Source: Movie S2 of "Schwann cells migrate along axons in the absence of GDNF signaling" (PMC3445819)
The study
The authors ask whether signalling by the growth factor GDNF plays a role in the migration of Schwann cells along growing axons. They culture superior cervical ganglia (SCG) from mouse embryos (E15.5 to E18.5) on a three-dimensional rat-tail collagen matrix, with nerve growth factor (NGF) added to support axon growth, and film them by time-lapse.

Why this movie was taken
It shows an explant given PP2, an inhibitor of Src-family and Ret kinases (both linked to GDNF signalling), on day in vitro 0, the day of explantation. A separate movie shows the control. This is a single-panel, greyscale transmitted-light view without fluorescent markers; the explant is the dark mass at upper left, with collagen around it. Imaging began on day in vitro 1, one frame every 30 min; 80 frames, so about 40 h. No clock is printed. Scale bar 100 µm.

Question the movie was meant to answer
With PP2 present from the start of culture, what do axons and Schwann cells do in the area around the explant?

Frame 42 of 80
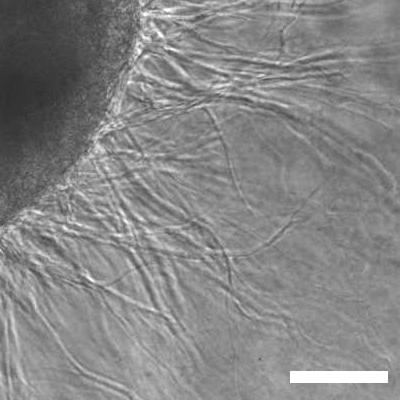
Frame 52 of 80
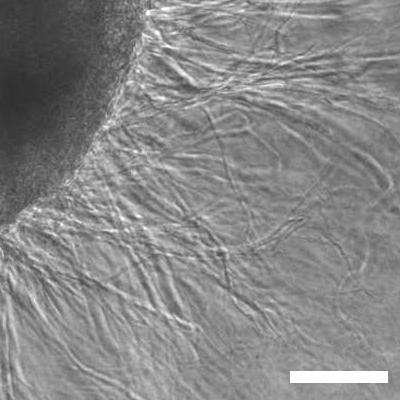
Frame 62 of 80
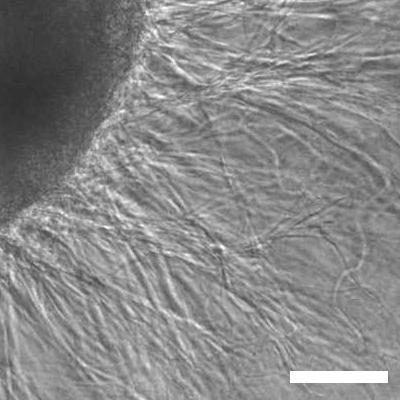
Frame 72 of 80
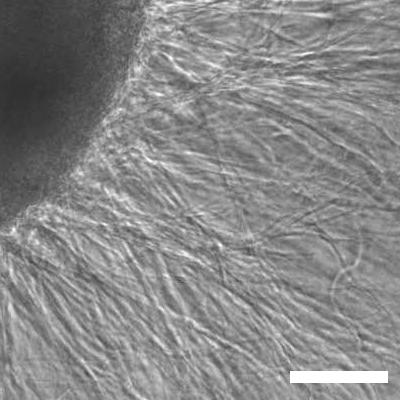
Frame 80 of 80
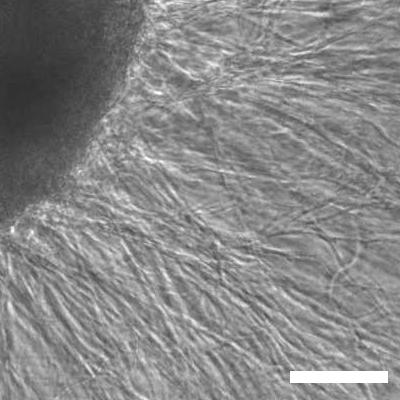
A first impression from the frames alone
A granular, beaded zone builds up beside the ganglion and stays there: possibly Schwann cells that left but stalled. Seen: the gaps beside the margin are clear with separate neurites in frames 12-42. From about frame 55, and clearly from 62, they fill with bright and dark granules a few µm to about 10 µm across. This texture persists to frame 80 and is not seen to advance outward along the axons, while the axon tracks outside it stay smooth. Inference: Schwann cells may exit the explant in PP2 but fail to disperse. That would be a defect in movement along axons rather than in exit, and it would change how 'no migration' is read. Stacked crossing neurites or axonal varicosities could give the same texture without markers.

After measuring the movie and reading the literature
Grainy rim beside drug-treated ganglion: probably crossing axons
In one film, a slightly grainy rim slowly forms beside a drug-treated ganglion; it contains no detectable moving cells and overlapping nerve fibres can look much the same, so it is not evidence that glial cells left and stalled, although motionless cells could not be ruled out without a stain.

First, what could not be done. Whether Schwann cells sit in the grainy rim needs a nuclear or glial stain, or a z-stack, of day-0 PP2 explants. None exists in the movie or in the figures viewed, and there is only one day-0 PP2 movie.

The rim is partly real. In one sector of one ganglion the strip about 10-50 µm from the margin turns mottled from about frame 50, while axons beyond stay straight. Fibre order there falls from 0.51 to 0.39 over the movie, against 0.62-0.66 (frames 32-80) at 80-120 µm. But the decline is gradual: a fixed patch does not change between frames 42 and 80, the 50-80 µm belt barely changes, and in the upper sector order is lost farther out instead. The control also loses order near its edge.

The likeliest reading is crossing axons. Superimposing fibre patches from the same movie on rotated copies (36 patches) moves the texture to that of the median rim patch at 50-60°. The limit is plain: rim patches vary, and the best single angle covers only 7 of 20, with 4 of 20 also fitting uncrossed fibres. Crossing fibres are therefore sufficient for the typical patch, not proven for all.

No migrating body was detected. After flow correction the rim is quiet in 5 of 5 frame pairs, with 0-0.5% of its area changing strongly against 23-53% in the control, whose value is inflated by shift and focus change. Implanted moving bodies of high contrast were recovered at every site; faint ones were not. Motionless cells would escape this test.

My earlier thought that the rim is squeezed into being by an inward-sliding gel does not hold in time. The gel does slide inward, with a gradient beside the margin, but the gradient is steepest in frames 14-30, before the rim appears, and is shared with the upper sector and the early control; margin spreading has stopped by about frame 55. The slide is seen; a role in the texture is untested.

Stalling near the ganglion has precedent. In the same assay, Nrg1 type III mutant explants keep S100-positive cells proximally and the authors propose stalling (PMC3241675). The source paper suggests PP2 partly mimics that loss, yet reads this movie as bare axons from too few Schwann cells; Fig. 2C shows a similar fine mottle, and Fig. 4I shows DAPI spots by an aphidicolin explant.

Verdict: a weak, gradual texture, probably overlap; the stalled-cell reading is unsupported but not excluded (about 0.13).

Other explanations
1. Schwann cells left and stalled (about 15%). For: same assay, S100+ cells kept proximal in Nrg1 type III mutants (PMC3241675); DAPI spots just outside aphidicolin explants (Fig. 4I). Against: no spindle body like those in S3; no moving body in the rim in 5 of 5 frame pairs. Not excluded: cells that never move in view, or faint ones.
2. Ganglion edge flattening outward as the main cause (about 10%; a likely contributor). For: 11-12 µm of spreading, brightest grains abut the edge. Against: spreading stops by about f55 and grains lie out to 40-50 µm.
3. Varicosities or dying-cell debris (about 6%). For: PP2 at DIV3 raises nuclear fragmentation (Fig. 3E). Against: no discrete bright debris seen; untested.
4. Defocus or compression blur (about 4%). For: late contrast drop near the margin. Against: distal tracks stay sharp.

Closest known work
PMC3241675 (passages opened): same group and assay. ErbB inhibitor from DIV0 gives bare axons; Nrg1 type III mutants keep S100+ SC almost only proximally, and the few SC near explants 'rather stall than migrate'. Same: stall near the ganglion. Differs: pathway, and cells identified by stain. PMC3445819 (opened): this movie, read as absence of migrating SC; it already links PP2 to that pathway. Left as new: only an unlabelled texture in one movie. Searches on axon traction and PP2 with Schwann cells gave nothing closer by title and opening; those papers were not opened.

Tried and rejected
Small-patch correlation as a moving-cell detector: missed 30 of 30 implants (true 15.8 px, read -2.5 to -0.1), so its zero outward fraction says nothing about single cells. Flow-corrected residual: implants at about 8 µm/h clear at amplitude 50 (25 of 25 sites 0.74 or more), mostly raised at 30, unreliable at 15. Single-patch superposition replaced by 36 base and 20 rim patches, which weakened it. Compression as cause of the rim: rejected as unsupported by timing. Dark-speck drift tracking jumped to another object. One script returned nothing.

